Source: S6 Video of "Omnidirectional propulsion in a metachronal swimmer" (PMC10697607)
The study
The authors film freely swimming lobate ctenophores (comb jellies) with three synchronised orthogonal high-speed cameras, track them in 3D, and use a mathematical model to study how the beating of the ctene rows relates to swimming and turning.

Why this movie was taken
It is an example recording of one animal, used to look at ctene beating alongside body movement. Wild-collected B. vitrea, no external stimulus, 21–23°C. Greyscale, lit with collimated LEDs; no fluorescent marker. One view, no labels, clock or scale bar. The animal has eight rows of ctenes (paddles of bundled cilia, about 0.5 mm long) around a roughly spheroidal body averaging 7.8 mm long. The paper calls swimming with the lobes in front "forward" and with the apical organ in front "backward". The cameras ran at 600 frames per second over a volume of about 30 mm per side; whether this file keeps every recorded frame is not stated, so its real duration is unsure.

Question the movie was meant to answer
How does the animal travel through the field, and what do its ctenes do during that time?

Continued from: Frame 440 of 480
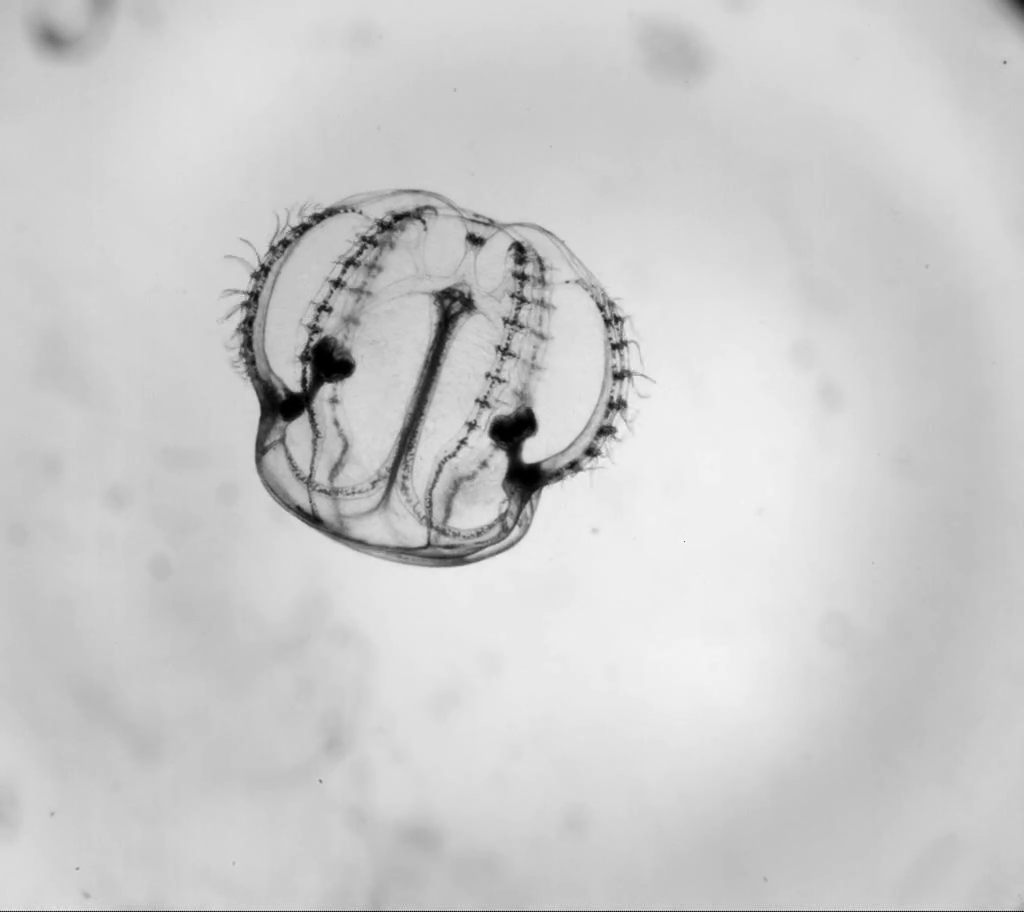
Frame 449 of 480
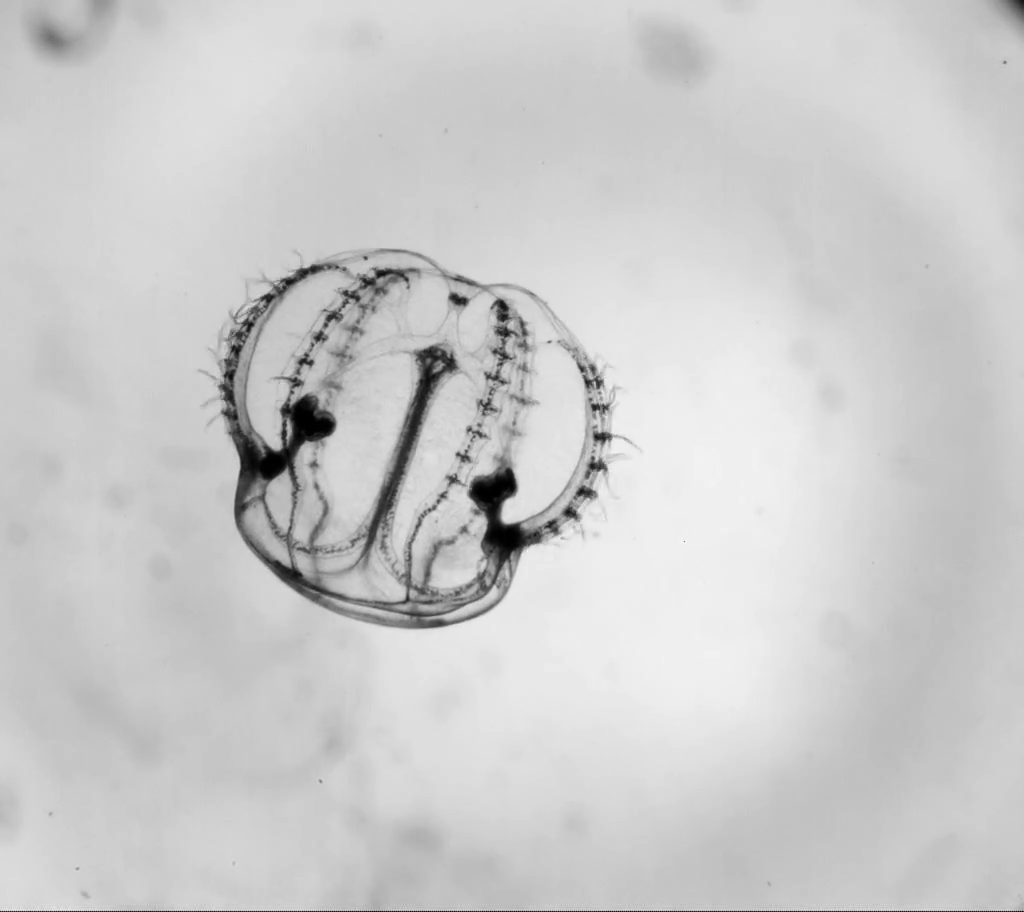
The ctenophore keeps swimming lobes first, with oral thrust slightly ahead of drag. It covers about a sixth of its body length, nearly a tenth faster per frame than before, with travel aligned to the pharynx. The pharynx and bulb line turn only about 1° or less, and bulb and row spacing barely changes, so turning and roll torques are nearly balanced.

The flank ctenes still pass through the same regular cycle: outstretched paddles return on the trailing flank about every fourth frame, with looped or hooked postures between, tips trailing toward the apical organ as expected for aboral power strokes. If that is one true beat, the animal gains about 7% of its length per stroke, roughly one ctene length for an average-sized animal.

The speck behind the apical organ still follows at about two-thirds of body speed. Water on the midline is therefore drawn along, while any backward jet from the rows probably runs elsewhere.

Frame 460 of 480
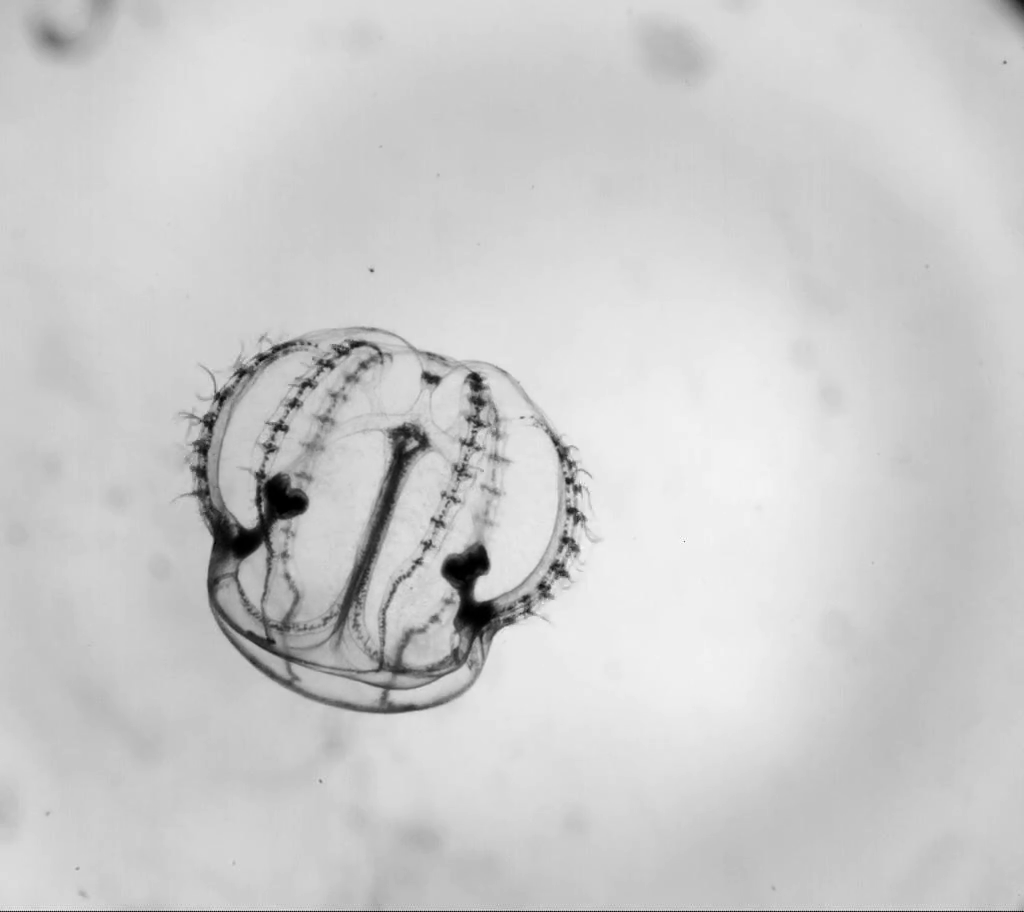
The ctenophore holds a straight, lobes-first course in this view while pitching gently out of it. It covers a little over a fifth of its body length, slightly faster per frame than before, with travel along the pharynx. The pharynx and bulb line turn less than a degree, so oral thrust and drag remain close to balanced, with in-plane turning torque near zero.

Pitch shows in the rows: sharp ones shift slightly aborally relative to the body while blurred, probably far-side ones shift orally. The two lobe rims separate as well, which fits that tilt, though slight lobe opening could add to it. Thrust probably differs between rows facing toward and away from the camera.

Flank ctenes keep cycling between outstretched and hooked. The leading flank slows slightly, to about one beat every four frames, so the two flanks now beat at closer rates as the course straightens. The midline speck behind the apical organ now follows at only about half body speed, as expected if entrainment weakens as the body pulls away. An off-midline speck barely follows, but its depth is unknown.

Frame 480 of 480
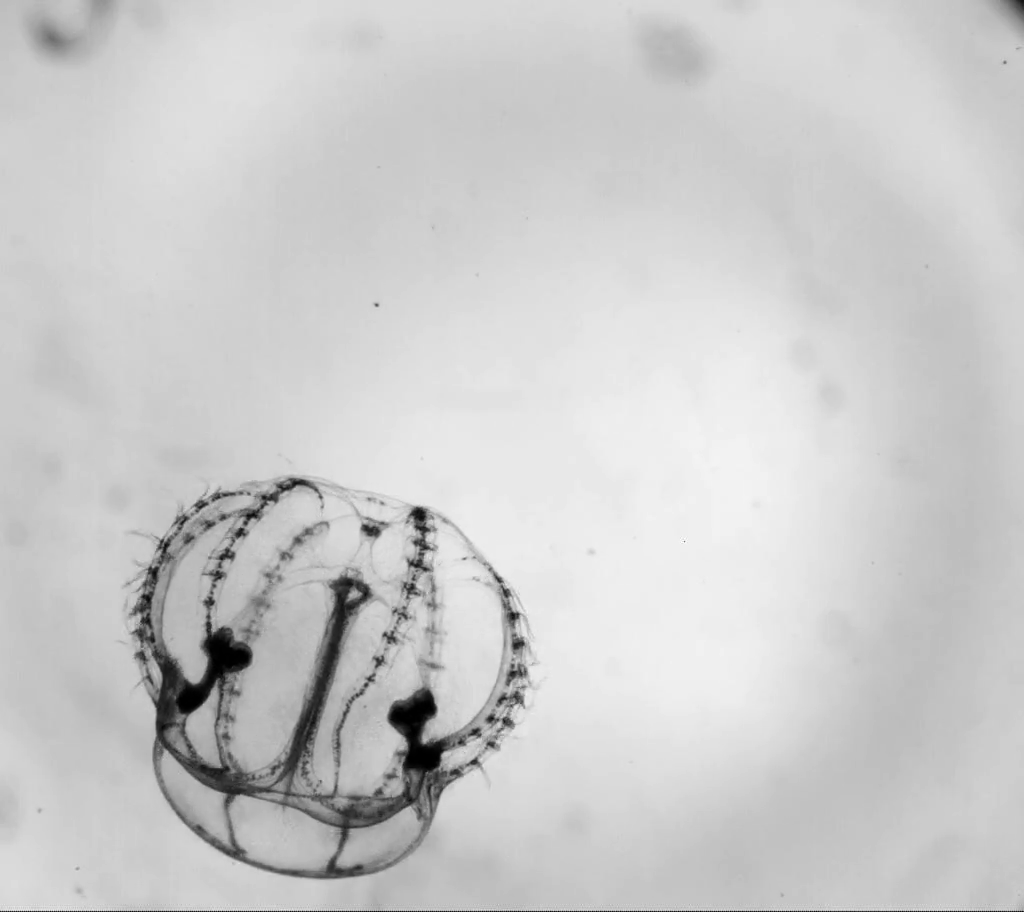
The ctenophore ends the recording cruising forward, lobes first, while pitching more strongly out of the view plane. It covers nearly two-fifths of a body length at an even pace, close to the previous speed, so oral thrust now roughly matches drag.

Pitch has grown. Sharp rows keep shifting aborally and blurred rows orally, and the gap between the lobe rims roughly doubles, exposing canals in one lobe wall. Unequal thrust between near-side and far-side rows is probably responsible, though lobe opening could add to the gap. The pharynx and bulb line turn back 1–2°, swinging the lobes slightly away from the former leading flank; the pitch may contribute.

Ctenes on both flanks keep beating, now at the same rate of about one beat every 4.1–4.2 frames. The midline speck follows at about a third of body speed, falling to a quarter by the end, supporting fading entrainment. Overall, the ctenes stayed active from backward swimming through sideways drift, near-hover and forward cruise. The flank rows reversed their stroke direction between hover and cruise, so redirecting thrust mattered more than stopping the rows.

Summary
The ctenophore rows with eight rows of ctenes, and its path depends on how thrust is shared among them and which way they stroke. In ctenophores generally, the apical organ paces rows whose beats travel as metachronal waves. Times are frame numbers, since real duration is unsure.

- Frames 1–37: it swam backward, apical organ first, by about a fifth of a body length, with flank power strokes toward the mouth.
- Frames 37–276: it slid sideways, rolling one way, then the other. Its apical end tilted toward the leading flank, then turned back from about frame 129, fastest near frames 172–220, until the body stood upright.
- Frames 276–336: it nearly hovered, still rotating out of plane while both flanks kept stroking mouthward.
- Frames 345–365: the visible flank ctenes reversed their power strokes, from mouthward to toward the apical organ.
- Frames 336–480: it accelerated forward, lobes first, for about 1.4 body lengths, gaining speed until about frame 470. The path curved until about frame 440, then ran nearly straight with growing pitch.

The ctenes beat throughout, so reversed and redistributed strokes, not stopping and starting, probably drove these changes.

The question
The movie answers most of it for the flanks. The travel is clear in this view: a short backward advance (1–37), a long sideways drift (37–276), a near-hover (276–336), then forward swimming (336–480), during which the animal crosses much of the field. Movement along the viewing axis is hidden.

The ctenes beat throughout on both flanks, about once every 3.6–4.2 frames. If this file advances at about 120 frames per second, as a companion recording does, that is roughly 29–33 Hz. Until about frame 345, recovering ctenes hook with their tips trailing toward the mouth, the mark of mouthward power strokes (frames 300–307). By about frame 365 the hooks are mirrored and the power strokes sweep toward the apical organ (frames 422–429). The metachronal wave on the leading flank also runs in opposite directions in the backward and forward phases, each time against the power stroke, as in other ctenophores [PMC7576154]. Rows facing the camera are hard to read, and amplitude was not measured, so links between particular rows and turns remain inferred.

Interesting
1. Hovering while rowing. Near frames 276–336 the animal hardly travels, yet both flanks stroke mouthward and a particle is carried past the lobes. Unseen rows may oppose them, the animal may move along the viewing axis or support its weight, or its unseen apical end may be held. Confidence is high for the strokes, low for the cause. Combine the three camera views with particle velocimetry and stroke tracking for each row.

2. Turning against the beat rate. While the lobes swing toward the leading flank (about frames 395–450), that flank beats some 5% faster than the trailing one, the opposite of what faster trailing strokes would predict. The rates converge as the course straightens. Stroke amplitude or unseen rows may set the turn. Confidence is moderate, since only profile rows were timed. Measure frequency and amplitude in all eight rows at the full 600 frames per second.

3. Water follows the apical end. A midline speck trails at about 70% of body speed (frames 432–440), fading to about a quarter by frame 480. The body probably drags water along, which could affect wake and prey signals. Confidence is moderate, from one particle. Use volumetric flow imaging, comparing live animals with towed models.

